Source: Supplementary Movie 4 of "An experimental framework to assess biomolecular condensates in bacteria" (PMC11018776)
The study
The authors express fluorescently tagged proteins in living Escherichia coli and develop tests of the material state of the bright spots (foci) they form. Their main protein is McdB, a cyanobacterial protein involved in positioning carboxysomes.

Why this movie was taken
It tests how foci respond to a sudden change in cell volume. E. coli BL21 cells overexpress a fluorescent mNeonGreen fusion (green), most likely mNG-McdB; the movie's own description does not name the protein. In the methods, a 405 nm laser pulse (1 s, 50 mW) is aimed at a 0.5 µm region at one cell pole to lyse the cell there. Three fields are shown side by side; the frames do not label them or mark the targeted pole. The printed clock runs from 00:00 to 03:32 over 213 frames, probably minutes:seconds, so about 1 s per frame; the methods instead give 500 ms intervals for 60 s. Scale bar 1 µm.

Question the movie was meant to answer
What happens to the green signal, in the foci and elsewhere in the cell, when one pole is lysed?

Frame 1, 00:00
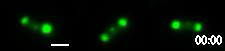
Each field holds one E. coli cell that has packed most of its overexpressed mNeonGreen fusion, probably mNG-McdB, into a dense focus near each end, leaving a dilute pool in the cytoplasm between. mNeonGreen reports where the protein is, not what state it is in. The foci could be condensates, in which molecules exchange with the dilute pool and stay assembled only while that pool remains above a saturation concentration, or they could be solid-like aggregates. Their polar position does not decide this: in E. coli the nucleoid fills mid-cell and tends to exclude large assemblies of either kind toward the poles.

Lysing one pole should break the envelope and let the cytoplasm spill into a much larger volume. If the foci depend on the dilute pool, they should shrink or dissolve as it drops; aggregates should largely persist.

At this point the fusion is still concentrated and confined. All three cells show two bright foci joined by weak cytoplasmic signal, which suggests that the envelopes are still holding their contents, though the frame does not show whether the pulse has been fired. One focus clearly dominates in the left cell, and the middle cell carries a small third focus between its poles, so the protein is not divided identically among cells.

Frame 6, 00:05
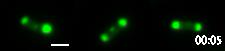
All three cells hold their mNeonGreen fusion in the same steady distribution over these five seconds. The polar foci keep their size and brightness, the weak cytoplasmic signal still joins them, and no fluorescence spreads outside any cell. Freely diffusing proteins of GFP size are known to cross an *E. coli* cell in about a second, so a large breach should already have drained much of the dilute pool. Its persistence suggests that the envelopes are still sealed, either because the pulse has not been fired or because it has not yet opened a hole.

The small third focus in the middle cell also stays in place, without visibly dissolving or joining a polar focus, so it is probably too large to move quickly through the crowded cytoplasm. This stability does not separate the two models: a condensate exchanging molecules at equal rates in and out would look as constant as a solid aggregate. It does provide a baseline, with little bleaching, for judging any later loss.

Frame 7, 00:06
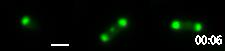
The left cell has probably been breached at the pole that held its larger focus: within about a second that focus vanishes and the dilute mNeonGreen pool falls steeply, leaving only a faint trace beside the surviving focus. Turgor would drive cytoplasm out of a polar hole at this speed, and the focus could have been ejected whole or dispersed into the medium; no fluorescent cloud is caught outside. The 405 nm pulse could also have bleached fluorophore at that pole, so this loss alone does not show that the focus dissolved.

The opposite focus is more informative. It persists, and looks slightly brighter and rounder, although the pool around it has dropped. The brightening may be only a small shift of the cell as pressure is lost. A condensate might need longer to dissolve, so its fate over the next seconds is the real test.

The other two cells keep their foci and dilute pools, so their envelopes still appear sealed.

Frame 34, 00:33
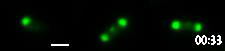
The left cell's surviving focus is probably feeding mNeonGreen fusion back into the emptied cytoplasm. Over 27 s, a very faint trail lengthens gradually from this focus along the cell axis toward the lost pole, where no new focus forms. That is far slower than free diffusion across the cell, so release from the focus may set the pace, as expected of a condensate whose dilute pool has dropped. Recovery of fluorophores driven into a dark state by the pulse could also contribute.

The focus itself shows no clear shrinkage or dimming, though its bright core may be display-saturated, hiding a modest loss. It has therefore not dissolved quickly, and a slowly exchanging condensate and a partly soluble aggregate both remain possible. The trail stays within the cell's former outline, so a wide-open breach is less certain than I suggested; bleaching or a small or resealed hole would also fit.

The other two cells keep their foci and dilute pools without a sustained change, which argues against a general focus or illumination effect.

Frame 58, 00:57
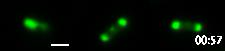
The left cell enters a second, abrupt phase: at about 00:34 the slow refilling of its cytoplasm suddenly speeds up more than tenfold. Within two or three seconds mNeonGreen fusion forms a dim patch toward the lost pole. Only then, mainly from 00:38 to 00:48, does the surviving focus stretch along the cell axis, from about 0.45 to 0.7 µm, after which it changes slowly through 00:57.

Twenty-eight quiet seconds followed by a jump fit poorly with a condensate simply loosening as its dilute pool falls below saturation, since that pool had already dropped by 00:06. Something probably gave way: a weakened envelope losing its remaining turgor, or the nucleoid no longer blocking passage. The focus's outer edge withdraws by about 0.15 µm from its pole as it stretches, which would suit contents settling in a depressurised cell, although movement of the whole cell is not excluded.

A rigid aggregate would not be expected to deform this way, though a loose clump could come apart. Display saturation hides whether the core is losing protein, so the spreading is not proof of net dissolution.

The other two cells keep compact foci and a weak pool, so the change is specific to the left cell.

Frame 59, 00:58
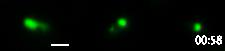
The middle and right cells have now probably taken their own laser hits, each losing one polar focus and most of its dilute mNeonGreen pool within about a second. From here they are replicates of the left cell's experiment rather than undisturbed controls.

The middle cell's opposite focus keeps its size and brightness; the right cell's dims by roughly a tenth and edges very slightly inward. The middle cell's small third focus remains, about a third fainter. Outflow through a polar hole could eject the nearby focus and drain the pool, but no cloud appears outside and the survivors are not strongly dragged. Bleaching fits equally well: a 1 s pulse could darken the targeted focus directly, and mobile molecules from the rest of the cell as they diffuse through the beam.

Dissolution is a poor explanation for the abrupt losses, since the left cell's survivor took tens of seconds to loosen. Whether these remaining foci now spread similarly will test whether that response is reproducible.

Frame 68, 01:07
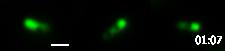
The middle and right cells are regaining a weak mNeonGreen pool, faster than the left cell did. In the right cell the faint signal extends from the surviving focus across the emptied cytoplasm in about five seconds and then brightens; in the middle cell a dim patch appears toward the lost pole by 01:00 while the small third focus recovers its earlier brightness. Free GFP in *E. coli* recovers after bleaching with a half-time near 0.3 s (PMC5966378), so slow release from the dense protein, or transport of larger assemblies, probably limits refilling.

The right cell's focus withdraws about 0.1 µm from its pole, mostly in the first four seconds, and lengthens along the cell axis from about 0.35 to 0.45 µm. The middle cell's focus lengthens only slightly, so the shape change is not yet clear in all three.

The right cell's returning signal does not gather where the lost focus sat. It peaks some 0.4 µm further in, beyond a dimmer gap, and the targeted cap stays dark. A focus merely bleached in place should regain light at its own site if its molecules exchange, so this favours loss or retreat of material from that pole, unless an immobile bleached mass still occupies it. The left cell is nearly unchanged apart from slow brightening of its far patch.

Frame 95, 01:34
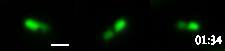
The middle cell now joins the loosening response, so all three surviving foci have spread along the cell axis. Its refilling turns abrupt first: at about 01:10 signal between the small third focus and the lost pole jumps by nearly half within a second, and over the next several seconds the third focus fades into an elongated patch there. The left cell showed a similar jump 28 s after its loss, this cell 12 s after, so a barrier such as the nucleoid or a weakened envelope may give way suddenly. The third focus either moved poleward or dispersed into the patch; the frames cannot separate these.

The middle cell's surviving focus lengthens from about 0.5 to 0.6 µm, mainly by 01:25, leaving a dimmer gap. The right cell's focus also elongates, its far patch brightens and the gap between them partly fills. The left cell changes little.

The shared shape change makes rigid aggregates less likely, but dissolution into an evenly mixed pool is not what I see. The mNeonGreen fusion collects on both sides of a gap, where the nucleoid probably excludes it. The far patch could be loosened protein filling nucleoid-free cytoplasm, a re-forming condensate, or bleached molecules being replaced by exchange.

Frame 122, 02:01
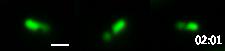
The middle cell's surviving focus keeps relaxing along the cell axis, from about 0.63 to 0.75 µm, almost all of it by extension toward the lost pole. The far patch moves about 0.1 µm farther into that pole, becomes rounder by about 01:43 and dims by roughly a tenth. The gap between them shifts the same way, so whatever excludes the mNeonGreen fusion there, perhaps the nucleoid, may be moving as the dense protein spreads.

The right cell's far patch stays about as bright while its focus shifts a little inward and lengthens slightly. The left cell's focus barely changes, but its far patch brightens slightly, by less than a tenth.

The far patches therefore no longer share one trend: the left is still filling slowly, the right has levelled off and the middle is falling. Imaging bleach alone is a poor explanation, because the dilute pools of the middle and right cells lost no more than about 2% over the 57 s before their pulses. In the middle cell, slow leakage through a damaged pole or return of protein to the larger focus, as in coarsening, remains possible. Saturation of the bright foci hides whether they gain or lose protein; they remain bright and deformable.

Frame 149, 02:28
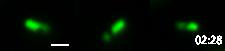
All three cells have almost stopped redistributing their mNeonGreen fusion. The middle cell's focus and gap creep slightly farther toward the lost pole until about 02:20; otherwise the surviving foci keep their stretched shapes, and the dim gaps hold in the middle and right cells. The far patches fade by nearly a tenth in the middle and right cells, while the left cell's patch grows slightly brighter. No cloud appears outside.

The loosening therefore looks like a relaxation to a new arrangement, not the start of full dissolution. A condensate draining steadily through an open hole should keep shrinking if its molecules exchange quickly. The plateau instead suggests that the cell has retained or resealed its envelope and the dense protein is near balance with what remains, or that release has become very slow.

The opposite trend in the left cell, and the negligible bleaching of all dilute pools before the pulses, make uniform imaging bleach an incomplete explanation for the fading. Slow leakage or return of protein to the foci remains possible, as does a small change in focus.

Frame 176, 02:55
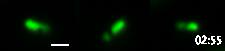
All three cells hold the plateau for another 27 s: the surviving foci stay stretched and in place, the gaps in the middle and right cells persist, and no mNeonGreen fusion appears outside. Brightness is nearly steady too; the middle and right far patches drop by only two or three percent and the left does not fade.

The lasting elongation is itself informative. Freshly formed McdB droplets in vitro fuse and relax into spheres within seconds, whereas droplets aged for 18 h no longer fuse (PMC10554743). These foci have not rounded up for more than a minute. The dense protein may be squeezed between the envelope and the nucleoid, may be too viscous or gel-like to relax, or may have become a concentrated but no longer condensed pool in nucleoid-free cytoplasm. Fluorescence alone cannot show that a dense phase remains, so the last possibility stays open.

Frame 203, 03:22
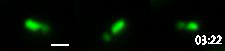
All three cells remain on their plateau: the surviving foci keep their stretched shapes, the far patches stay dim, and no mNeonGreen fusion appears outside. Any further dimming is too slight to separate from frame-to-frame variation, so continuing leakage, if there is any, must be very slow.

The lasting imbalance between the two ends is the useful evidence. Freely diffusing protein would be expected to even out between the poles within seconds, even around a nucleoid, yet each surviving focus has stayed much brighter than its far patch, in the left cell for over two minutes. This weakens my suggestion that the foci had become an uncondensed pool. Most of the protein is probably still held by mutual binding in a dense, slowly relaxing phase, or as large assemblies that cannot pass mid-cell; a barrier formed within the damaged cell is also possible. The cells therefore show partial loosening that stalls, without visible complete dissolution.

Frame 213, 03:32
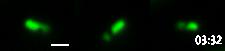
All three cells end the movie on the same plateau: over these last ten seconds the surviving foci stay stretched and in place, the far patches stay dim, and no mNeonGreen fusion appears outside.

For the question asked, each cell abruptly lost one polar focus and most of its dilute pool. The opposite focus then loosened along the cell axis over tens of seconds as weak signal returned toward the lost pole, and the process stalled before visible complete dissolution. That sequence, seen in three cells, is hard to reconcile with rigid aggregates and fits a dense phase that releases protein and deforms slowly, probably a viscous or gel-like condensate.

The cause remains less certain than the response. The protein now occupies a shorter stretch of each cell, about 1.3, 1.4 and 1.1 µm from left to right against roughly 1.7 µm at the start, and each surviving focus has withdrawn about 0.2–0.3 µm from its pole. Bleaching alone would not be expected to do this; loss of turgor and a shrunken cytoplasm could, although loosening or movement of the focus is another route. No membrane or medium signal shows an open hole, so lysis, and therefore true dilution, is still partly inferred from the experiment's design.

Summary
Each E. coli cell begins with its mNeonGreen fusion, probably mNG-McdB, concentrated in two polar foci joined by a dilute cytoplasmic pool. A condensate would exchange molecules with that pool and release protein when it is depleted; a rigid aggregate would largely persist unchanged. The left cell loses one focus and most of its pool at about 00:06, the other two at about 00:58, each within roughly a second. The surviving foci do not vanish. Weak signal creeps back in the left cell until about 00:34, then jumps; its focus stretches mainly from 00:38 to 00:48. In the right cell signal crosses the emptied cytoplasm within about five seconds while the focus withdraws from its pole and then lengthens. In the middle cell slow refilling jumps at about 01:10, the third focus merges into a far patch over the next several seconds, and the survivor lengthens until about 02:20. The elongated foci and dim far patches then last to 03:32. This fits slow, partial release from a viscous or gel-like phase.

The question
The movie answers this partly. What happens to the signal is clear: one polar focus and most of the dilute pool disappear abruptly (00:06 left; 00:58 middle and right), then the opposite focus spreads along the cell and dim signal reappears toward the lost pole, before a plateau (02:28–03:32). The movie's legend calls this solubilization of the opposing focus and a shift of signal to the other end. Loosening and a shift are visible; complete dissolution into an even pool is not. The cause is less clear. No fluorescence appears outside any cell, so lysis is not shown directly, and bleaching by the pulse could explain part of the loss. Yet the stretch of cell holding the protein ends 15–30% shorter and each surviving focus has withdrawn from its pole, which suits lost turgor better than bleaching alone. Saturated foci hide how much protein they release, and this movie includes no identified solid-aggregate control.

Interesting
The surviving foci stay elongated for over a minute, although fresh McdB droplets in vitro round up within seconds (PMC10554743). They may be gel-like, very viscous, or squeezed between envelope and nucleoid. I am moderately sure they do not behave as free, low-viscosity droplets. Unsaturated imaging with membrane and DNA dyes, plus half-focus FRAP, would test this.

A dim gap separates focus from far patch in the middle and right cells, and in the middle cell it shifts as the focus lengthens. The nucleoid may exclude the protein and move after damage. Confidence is low to moderate, since DNA is unlabelled; a labelled nucleoid protein such as HU would show it.

Refilling jumps suddenly 28 s after the loss in the left cell and 12 s after it in the middle cell, but starts at once in the right. A weakened envelope or nucleoid barrier giving way might set this lag. Confidence is low with three cells. Many cells imaged with propidium iodide and a second, freely diffusing fluorescent protein, alongside sublethal pulses, would separate leakage from bleaching.

